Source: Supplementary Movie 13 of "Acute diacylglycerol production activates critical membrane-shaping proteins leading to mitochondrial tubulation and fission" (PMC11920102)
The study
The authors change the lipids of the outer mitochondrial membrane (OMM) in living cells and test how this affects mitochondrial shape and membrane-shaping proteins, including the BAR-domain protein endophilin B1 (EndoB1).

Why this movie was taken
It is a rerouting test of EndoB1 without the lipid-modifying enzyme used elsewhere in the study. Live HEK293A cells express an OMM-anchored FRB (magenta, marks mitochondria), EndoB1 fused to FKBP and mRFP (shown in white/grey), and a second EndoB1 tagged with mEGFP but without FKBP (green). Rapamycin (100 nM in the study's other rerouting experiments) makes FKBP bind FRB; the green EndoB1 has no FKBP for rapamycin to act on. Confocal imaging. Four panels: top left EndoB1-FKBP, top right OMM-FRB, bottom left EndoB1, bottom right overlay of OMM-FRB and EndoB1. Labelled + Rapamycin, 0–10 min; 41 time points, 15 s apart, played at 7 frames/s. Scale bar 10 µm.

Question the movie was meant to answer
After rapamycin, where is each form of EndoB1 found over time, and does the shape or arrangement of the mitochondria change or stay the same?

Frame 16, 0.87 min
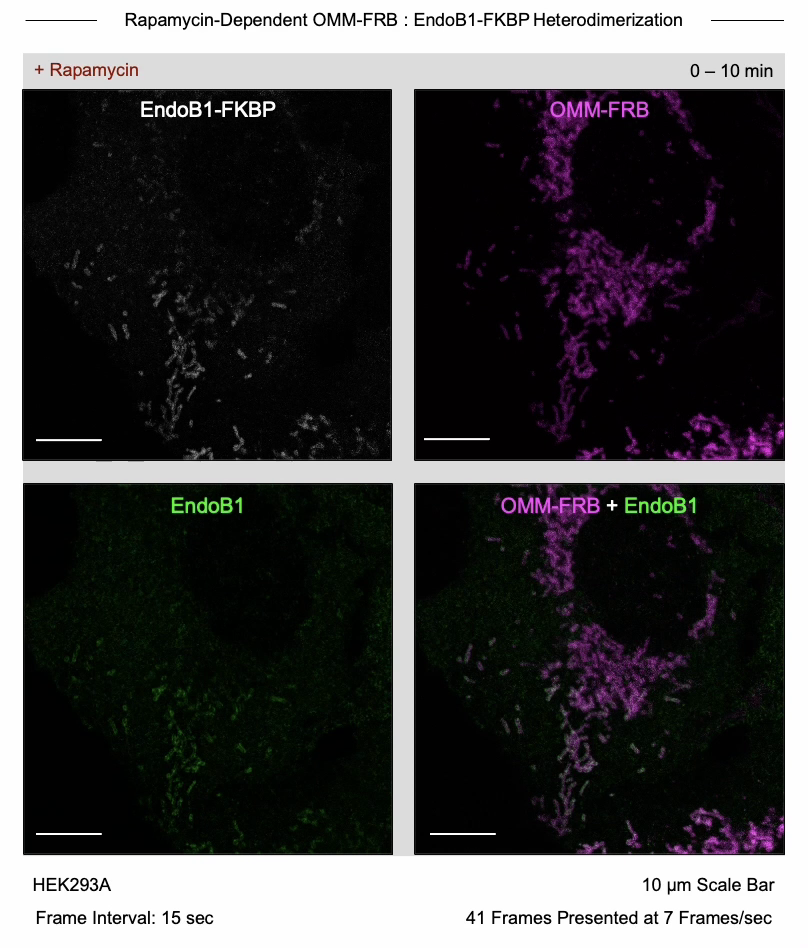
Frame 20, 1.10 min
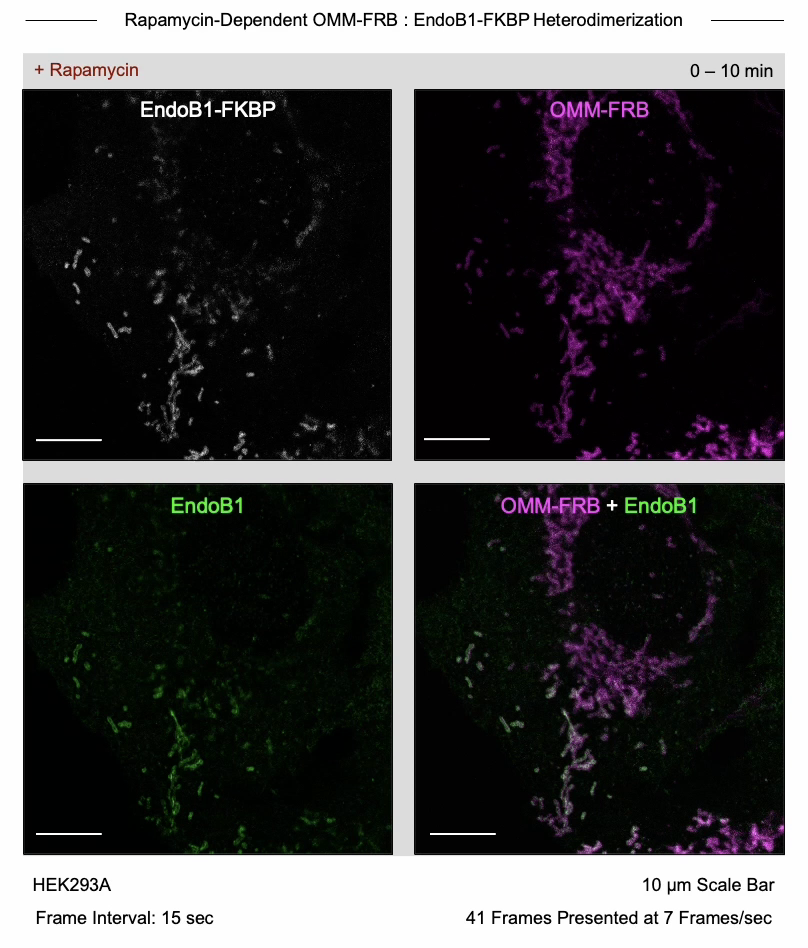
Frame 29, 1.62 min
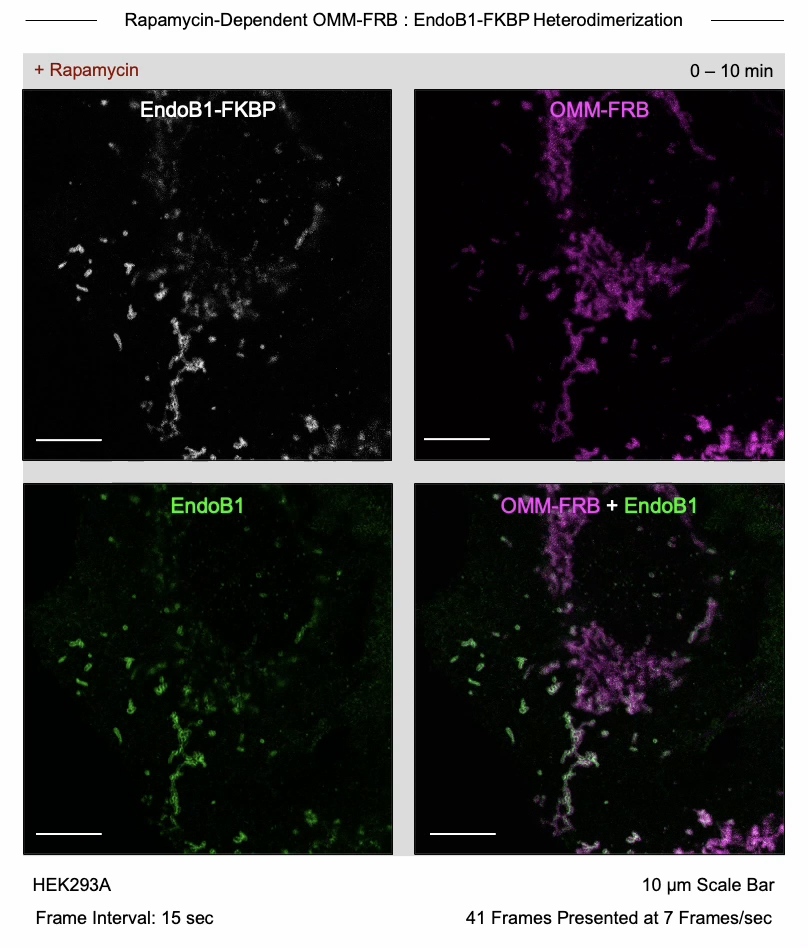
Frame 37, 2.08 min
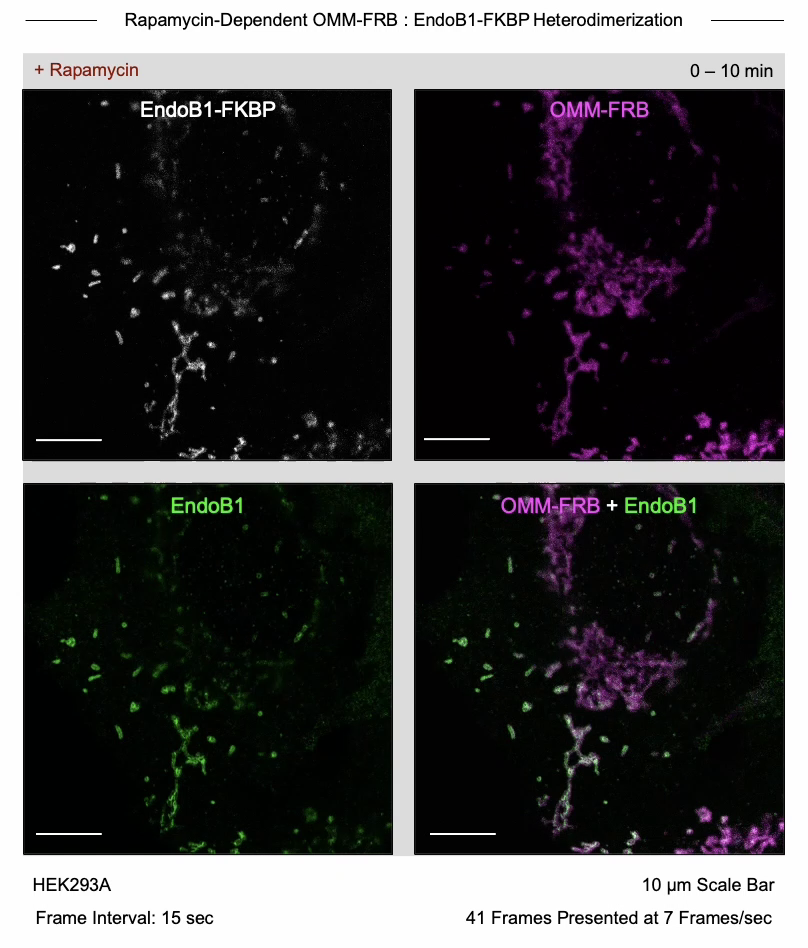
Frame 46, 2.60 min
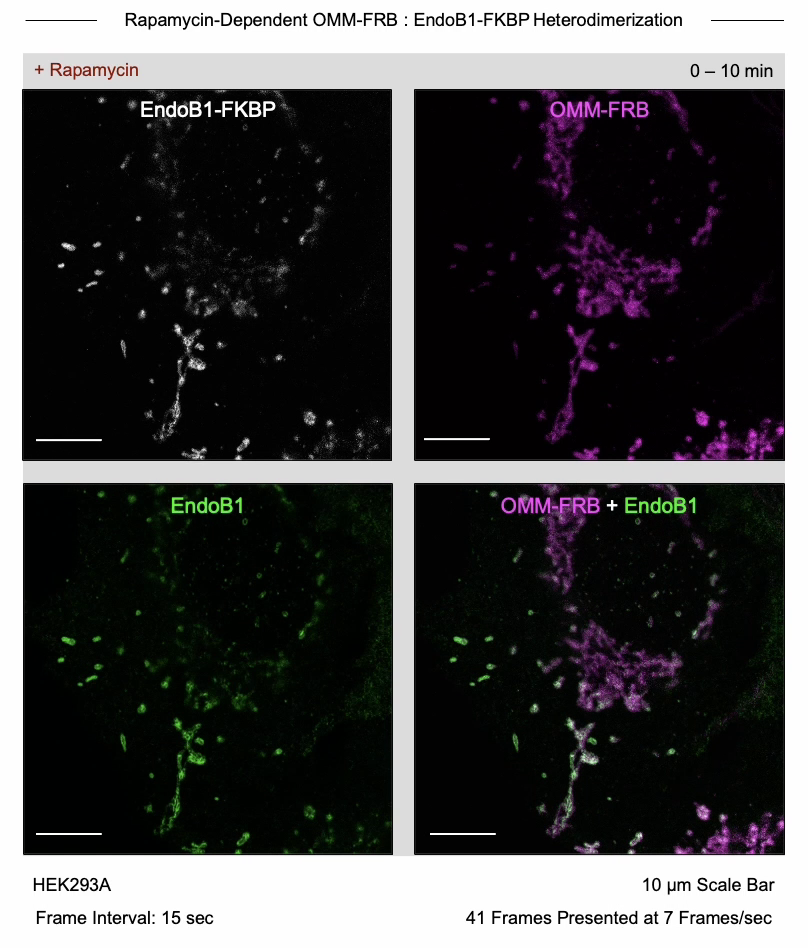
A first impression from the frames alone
EndoB1 loading does not follow anchor abundance: FRB-poor mitochondria get the strongest coat, and the difference is never evened out. Seen: from 0.87 min both EndoB1 forms label peripheral rods and the strand strongly. The perinuclear network and the lower-edge cell's mitochondria, with far more FRB, stay sparsely coated to 10 min. Established: rapamycin-bridged FKBP-FRB is tight, so early capture can be locked in. Inference: the pattern fits diffusion-limited capture of a limited supply, with exposed mitochondria acting as the first sinks and little redistribution later. Shielding of crowded network membrane, or a membrane property that favours EndoB1 on peripheral mitochondria, would look similar. Untethered EndoB1 is also enriched there, so the bias passes to the whole assembly. For users of rerouting tools, total anchor level would be a poor predictor of local dose.

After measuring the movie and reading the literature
Exposed mitochondria catch rerouted protein first
In all four cells measured, a protein tethered to mitochondria by a drug first coated the outer edge of the crowded mitochondrial network more than its anchor-rich core, and in the one cell where that protein was EndoB1 this difference was still clear after 10 minutes.

What could not be tested comes first. There is one EndoB1 rerouting movie, no inert-cargo time series, no FRAP and no expression titration, so cause is inferred.

Rapamycin tethers EndoB1-FKBP to an FRB anchor on mitochondria, and one might expect the coat to follow the anchor. In this cell it does so poorly at first. Left-hand rods start with about 60% of the cluster's FRB signal, yet by the seventh time point carry about eleven times more EndoB1 per FRB, and about seven times more at 10 min. Sparse pixels exceed the densest quartile 6.9-fold early and 3.7-fold at the end. Untethered EndoB1 follows the same map. Clipping and bleaching are too small to explain this.

The first reader's rule does not hold. FRB-poor mitochondria are not favoured as such: with crowding and position held fixed, more FRB predicts more EndoB1, increasingly with time, while crowding reduces it. The lower-edge cell is well coated in absolute terms, and the difference does shrink.

The pattern that repeats is rim before core. Loading falls with depth into the dense network in this cell and in all three measurable PLC movies, four of four cells and two cargoes. It therefore does not require an EndoB1 preference. Here the cytosolic pool is spent in one to two minutes, first next to the strand and in cluster gaps, and cluster loading then nearly stops. That fits capture by exposed membrane from a finite supply.

Several results limit this. Position in the field predicts early loading as strongly as crowding, so uneven arrival of rapamycin may contribute. A simple capture model at three diffusion constants beat FRB alone only modestly. Stills of two C-terminal cargoes at 90 s show no obvious dim core, and FKBP-EndoB1 labels the dense tip of another cell.

Persistence is not general. At 10 min the fold is 3.7 here, 2.2 in Movie 6, 1.3 in Movie 8 and reversed in Movie 7. EndoB1 assembly could lock the pattern in, but supply, PLC-driven fragmentation and cell-to-cell variation remain open, and display ratios of supply to anchor do not sort the movies.

The paper shows the pattern in Supplementary Fig. 12c without comment. The nearest opened papers, on rerouting and on Tom20 gradients, do not report it in the passages read. The physics is ordinary. The practical point is that average anchor level is a poor guide to early local dose.

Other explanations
1. Rapamycin reaches one side first. For: early loading depends on y and x (+0.51, -0.34 at point 4), the y term fading to +0.09 by 10 min; top rods load late. Against: does not readily give rim-over-core in 4 of 4 cells. About 45% as contributor, 12% as main cause.
2. Shielding of crowded membrane. For: core stays low here to 10 min. Against: cores fill in Movies 7 and 8, largely in Movie 6 (0.80 core vs 1.25 rim). These are DAG-producing PLC cells whose mitochondria fragment, which could itself open the core. About 12%.
3. EndoB1 preference or self-assembly. For: persistence is largest with EndoB1 (3.7 vs 2.2, 1.3, 0.6-0.7); by eye EndoB1-CT (Supp. Fig. 11b-c) and L227D (Supp. Fig. 12e) label more evenly, both lacking normal assembly. Against: rim-first loading occurs with PLC; by eye FKBP-EndoB1 in Supp. Fig. 12d labels its dense tip clearly; one movie per condition. About 5% as origin, 25% as cause of persistence.
4. Optics or display: thick perinuclear FRB haze may inflate the fold. Against: absolute EndoB1 signal differs, clipping minimal; Movie 6 used FRB-mRFP with a far-red cargo (Fig. 6 legend), so ECFP energy transfer is not required. About 6% as main cause.

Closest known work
Nearest opened: PMC2845799 (keyword passages), the original rapamycin rerouting to mitochondria; same FKBP-FRB trap within seconds; the passages seen do not treat loading per mitochondrion. PMC8301041 (keyword passages): endogenous Tom20 is richer on perinuclear than peripheral mitochondria, the same direction as FRB here, but for a resident protein and not acute capture. Search openings only: PMC7039206 (TPD54 rerouting captures vesicles on mitochondria), PMC11799418 (endophilin B1 structure). Left as new: rim-before-core loading after acute rerouting, counted in 4 cells, and its persistence with EndoB1 in one. Fast traps depleting a finite pool is established reaction-diffusion knowledge. The searches covered titles and abstracts only.

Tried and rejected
Unbounded cluster depth merged regions; replaced. First object script failed, rerun. Movie 7 cytosol in a check was background outside the cell; redone with a cell mask, whose mask still includes nuclear signal; Movie 7 and 8 folds at points 4-5 before loading are meaningless and not used. Capture model at D = 0.5, 2 and 8 um2/s gave only modest gains. Supply/anchor ratio did not explain persistence. Clipping and energy transfer rejected as main causes. Supplementary stills judged by eye only.

